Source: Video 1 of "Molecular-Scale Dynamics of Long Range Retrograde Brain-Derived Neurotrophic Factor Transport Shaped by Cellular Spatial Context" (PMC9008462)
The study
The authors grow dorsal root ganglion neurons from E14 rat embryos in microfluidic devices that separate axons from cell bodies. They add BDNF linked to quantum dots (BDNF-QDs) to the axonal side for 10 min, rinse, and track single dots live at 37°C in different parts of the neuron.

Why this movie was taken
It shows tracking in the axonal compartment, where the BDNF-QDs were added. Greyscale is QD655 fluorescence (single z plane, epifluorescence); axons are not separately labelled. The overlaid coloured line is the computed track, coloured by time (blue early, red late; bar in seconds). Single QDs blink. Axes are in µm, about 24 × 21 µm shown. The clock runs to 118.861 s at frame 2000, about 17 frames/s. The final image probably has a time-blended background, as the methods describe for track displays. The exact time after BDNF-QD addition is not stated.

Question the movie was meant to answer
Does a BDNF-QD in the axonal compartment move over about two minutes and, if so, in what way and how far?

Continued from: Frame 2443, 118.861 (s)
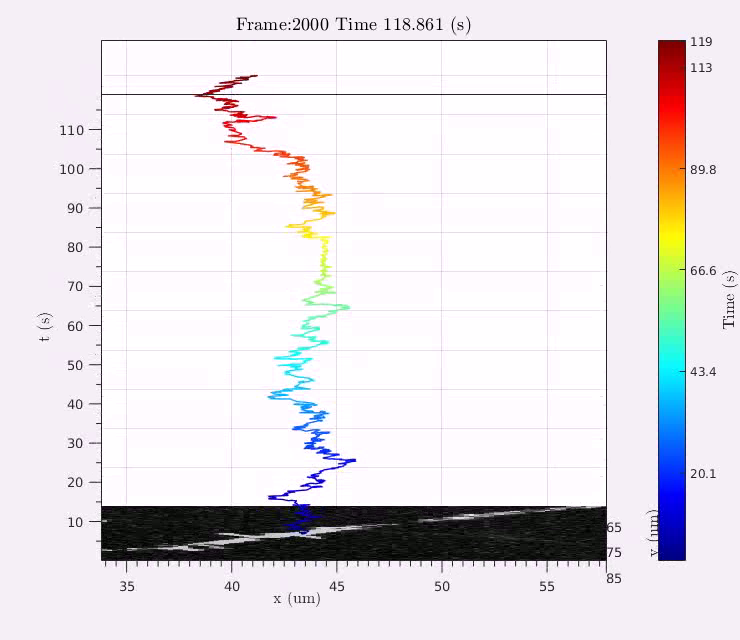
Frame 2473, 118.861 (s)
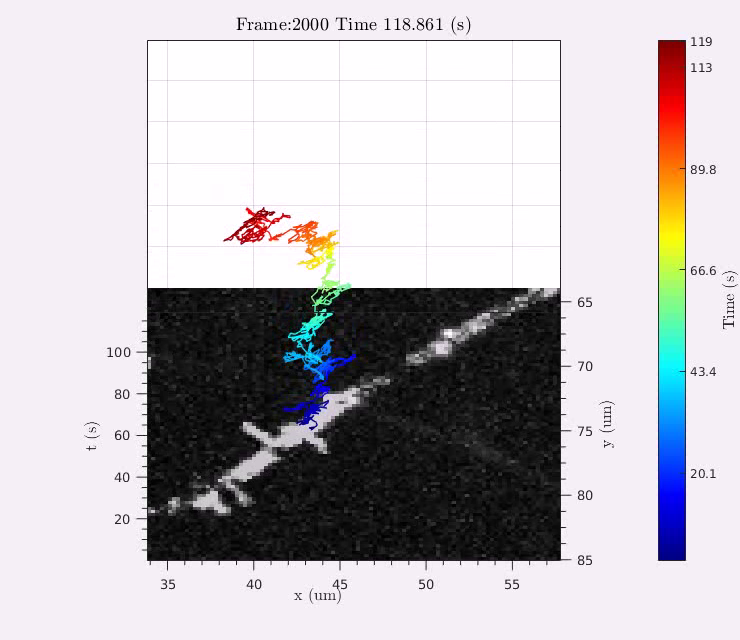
No further BDNF movement is recorded: the clock stays at 118.861 s, and tilting the finished track back toward the image plane only restores the view of its surroundings.

That view suggests a possible site for local holding. Averaged over the whole recording, the faint line I noted earlier runs up to the main axon near x = 46 µm and reappears more weakly on its other side, so a second axon or neurite probably crosses here, or a branch joins. The junction lies where the cargo turned back near 17 and 57 s and, within the resolution of the image, where it was held at about 65–74 s. Contact between two axons could locally alter membrane shape, adhesion or the underlying cytoskeleton and slow or trap receptor-bound BDNF. The coincidence is seen; that the junction causes the holding is a guess.

The QD signal also narrows past that point, but this does not show that the axon thins, because the broader signal closely follows the tracked path. Diffusion with occasional holding remains the best reading.

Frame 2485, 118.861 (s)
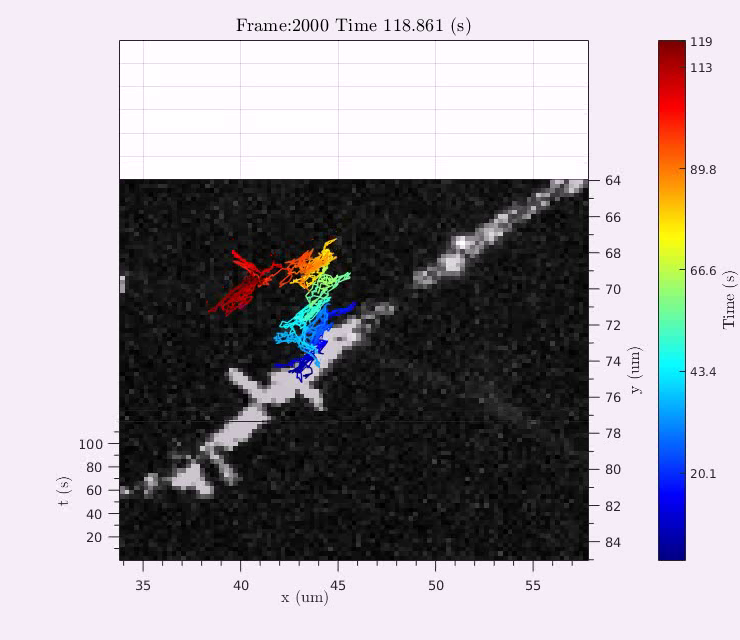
No further BDNF movement is recorded: the clock stays at 118.861 s, and the finished track is tilted further back toward the image plane.

The BDNF cargo's wandering is drawn out mainly parallel to the axon, both in the first stretch and in the one it reached after about 107 s. The thin process therefore seems to guide its diffusion in the same way in both places, and the late shift does not look like a change to motor transport.

The cargo turns back in the new stretch near x = 38.3 µm, yet bright signal continues along the axon to about x = 36.5 µm. Since the track does not reach that patch, it probably reports other BDNF-QDs. As at the opposite end, this argues against an absolute barrier; a chance reversal is enough to explain the turn. How far this cargo could eventually travel remains unknown.

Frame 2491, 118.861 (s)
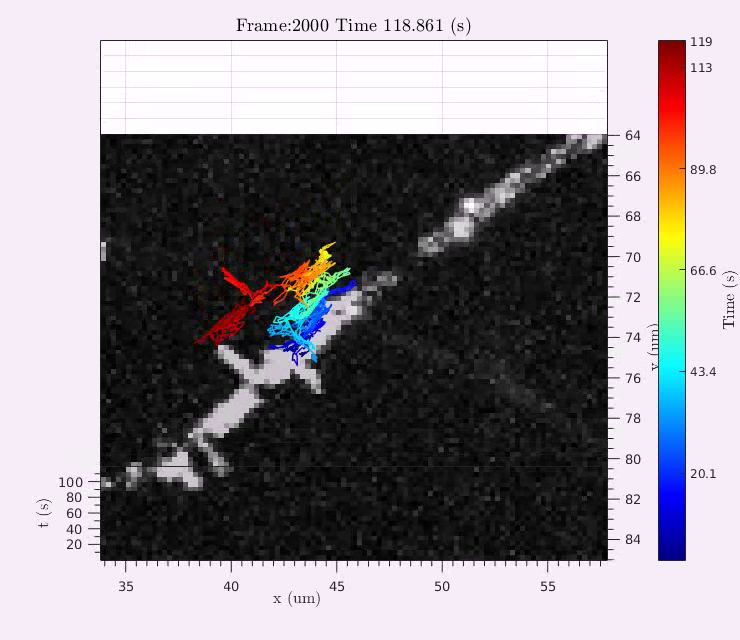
No further BDNF movement is recorded: the clock stays at 118.861 s, and the finished track is tilted still closer to the image plane.

The BDNF cargo's path is narrow in the side process it visited at about 100–106 s, where it goes out and back along nearly the same line, but zigzags across a wider band on the main axon before and after. If localisation error alone set the width, both should look similar, so the wider band probably includes real movement across the axon, although a change in dot brightness could contribute.

If that process is a filopodium, it probably contains mainly actin and few or no microtubules, as filopodia typically do in other work. Entry and return would then suit receptor-bound BDNF diffusing in the membrane better than a microtubule-driven endosome. The process is unlabelled and a QD swap remains possible, so this supports surface diffusion without proving it.

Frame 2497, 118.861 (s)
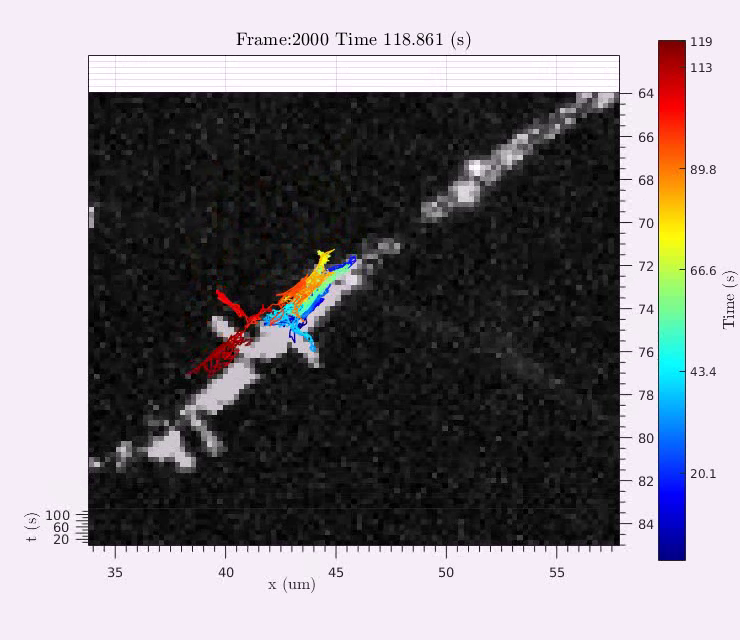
No further BDNF movement is recorded: the clock stays at 118.861 s, and the finished track is tilted almost flat onto the image plane.

With the time offset now small, the place where the BDNF cargo was held at about 65–74 s can be located better. Allowing for a remaining shift of roughly 1 µm, it lies near one margin of the axon, and its slight drift there runs at a steep angle to the axon's length. That margin is where the faint second process reaches the main axon, so an adhesion, membrane patch or endocytic site at the contact could have held receptor-bound BDNF, though this is a guess.

The side processes the cargo visited also leave the axon steeply and on opposite sides, as does an untracked projection farther along. They are short and do not lie on the faint line, so filopodia or young branches suit them better than that crossing process, although unlabelled processes cannot be identified. The interpretation of diffusion with temporary holding is unchanged.

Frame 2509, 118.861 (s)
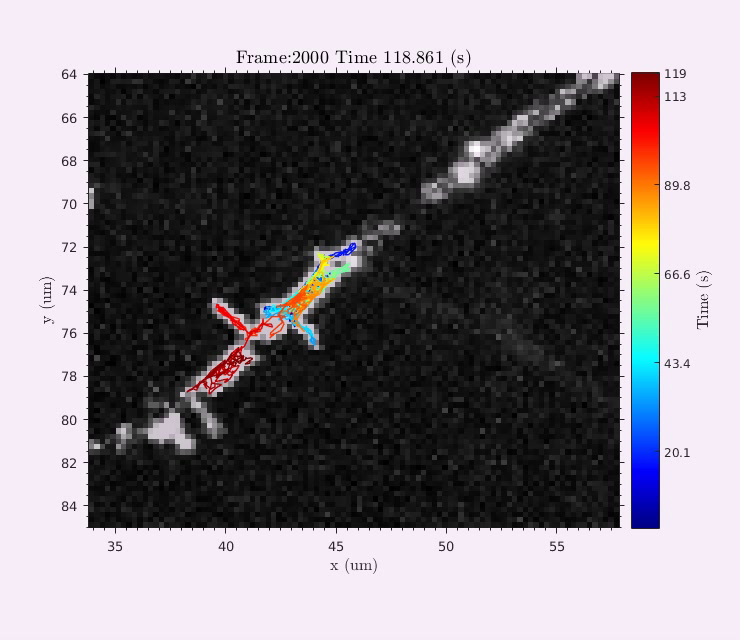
No further BDNF movement is recorded: the clock stays at 118.861 s, and the finished track now lies flat on the image plane, so positions can be read without the time offset.

The BDNF cargo's two long-explored stretches meet near the base of the side process it visited at about 100–106 s. Its track there is sparse and narrow, so it passed through rather than lingered. A leaky membrane or cytoskeletal barrier at that junction could have kept receptor-bound BDNF in the first stretch, but one crossing could also be chance.

The hold at about 65–74 s falls at the axon margin where the early far arm diverges and where the faint second process reaches the main axon. The cargo also came back to this spot near 80 s for about a second, so it may be a preferred binding place rather than a random stop. A dark gap separates the early arm from the one visited at 57 s, perhaps two fine processes or opposite axon margins at the junction. Overall, diffusion over about 10 µm with temporary holding remains likeliest, without sustained transport.

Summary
Sensory axons capture BDNF through TrkB and p75NTR. In other work, ligand-receptor complexes are then internalised into signalling endosomes that dynein carries toward the cell body. Here one BDNF-QD signal in the axonal compartment stays mobile for two minutes without a sustained run. Until about 95 s it shuttles within roughly 5 µm, mainly along one axis, with short sideways visits near 34 and 40 s. It is held almost still from about 65 to 74 s, then resumes wandering and briefly revisits the same spot near 80 s. At about 97–107 s it leaves this stretch and goes out and back along a thin side path. By 110 s it has moved on along the main axis, where it wanders again until 118.861 s. The final image, probably time-blended, shows QD signal continuing in line beyond both ends of the track, which supports one long axon. A second, very dim process meets or crosses it near the place of holding. Over 1–3 s the cargo spreads along the axon at about 0.2–0.3 µm²/s, close to the 0.29 µm²/s reported for QD-BDNF on the plasma membrane of other neurons (PMC3986401). Receptor-bound BDNF diffusing in the axonal membrane, with temporary holding, fits best. The same study saw diffusive exploration mixed with motor runs in neuronal processes, so an endosome moved by short, alternating runs remains possible.

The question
Yes, the BDNF-QD moves. The manner is back-and-forth wandering, guided along the axon and interrupted by holding. Its track spans about 10 µm, but it ends only about 3.4 µm from its start. The movie answers how far clearly for this one track, and the manner only partly. The frames up to 94.720 s show the repeatedly revisited stretch, and those from about 98 to 118.861 s show the shift. The tilted views show no long, steady slope, whereas other movies of the same study do show such slopes at about 1 µm/s over tens of micrometres. Its quickest steps, such as 2.4 µm in about 1 s near 79 s, are within what diffusion at the measured rate can produce. Blinking leaves identity slightly uncertain, mainly at 57 s beside a faint stationary spot; around 107–110 s the nearest mobile QD ahead is visible separately, so no swap with it occurred. Several other BDNF-QDs stay fixed, and at least two wander, one of them over some 4 µm and back, so this dot is not unique, but a few dots cannot give proportions. The movie cannot separate surface from endosome or give the cell-body direction.

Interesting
1. The cargo is held at 65–74 s near the axon margin, where a second dim process reaches the axon, then released. This could be a contact site, membrane domain, cytoskeletal tether or endocytic site. I am fairly sure of the hold, moderately sure of its position at the junction, and unsure of the cause. Two-colour imaging with clathrin, actin or adhesion markers, plus an acid wash or surface quencher, would test whether BDNF is still outside.

2. The cargo enters thin side paths near 34–40 and 100–106 s, and another BDNF-QD goes out and back in a further side projection at about 75–94 s. These may be filopodia or young branches sampled by surface BDNF. Confidence is moderate for the paths, low for their identity. Membrane, actin and microtubule labels would identify them.

3. The cargo moves from one long-explored stretch to another near a side-path base, suggesting a leaky barrier. Fewer than about one in twenty freely diffusing cargoes would stay so close for 95 s, yet the full 10 µm is what free diffusion would give in two minutes, so confidence is low. Actin rings about 190 nm apart, which in a model limit diffusion of transmembrane proteins along axons (PMC6497228), are too closely spaced to set a 5 µm stretch by themselves. Many tracks compared with simulated diffusion, before and after actin disruption, would test it.

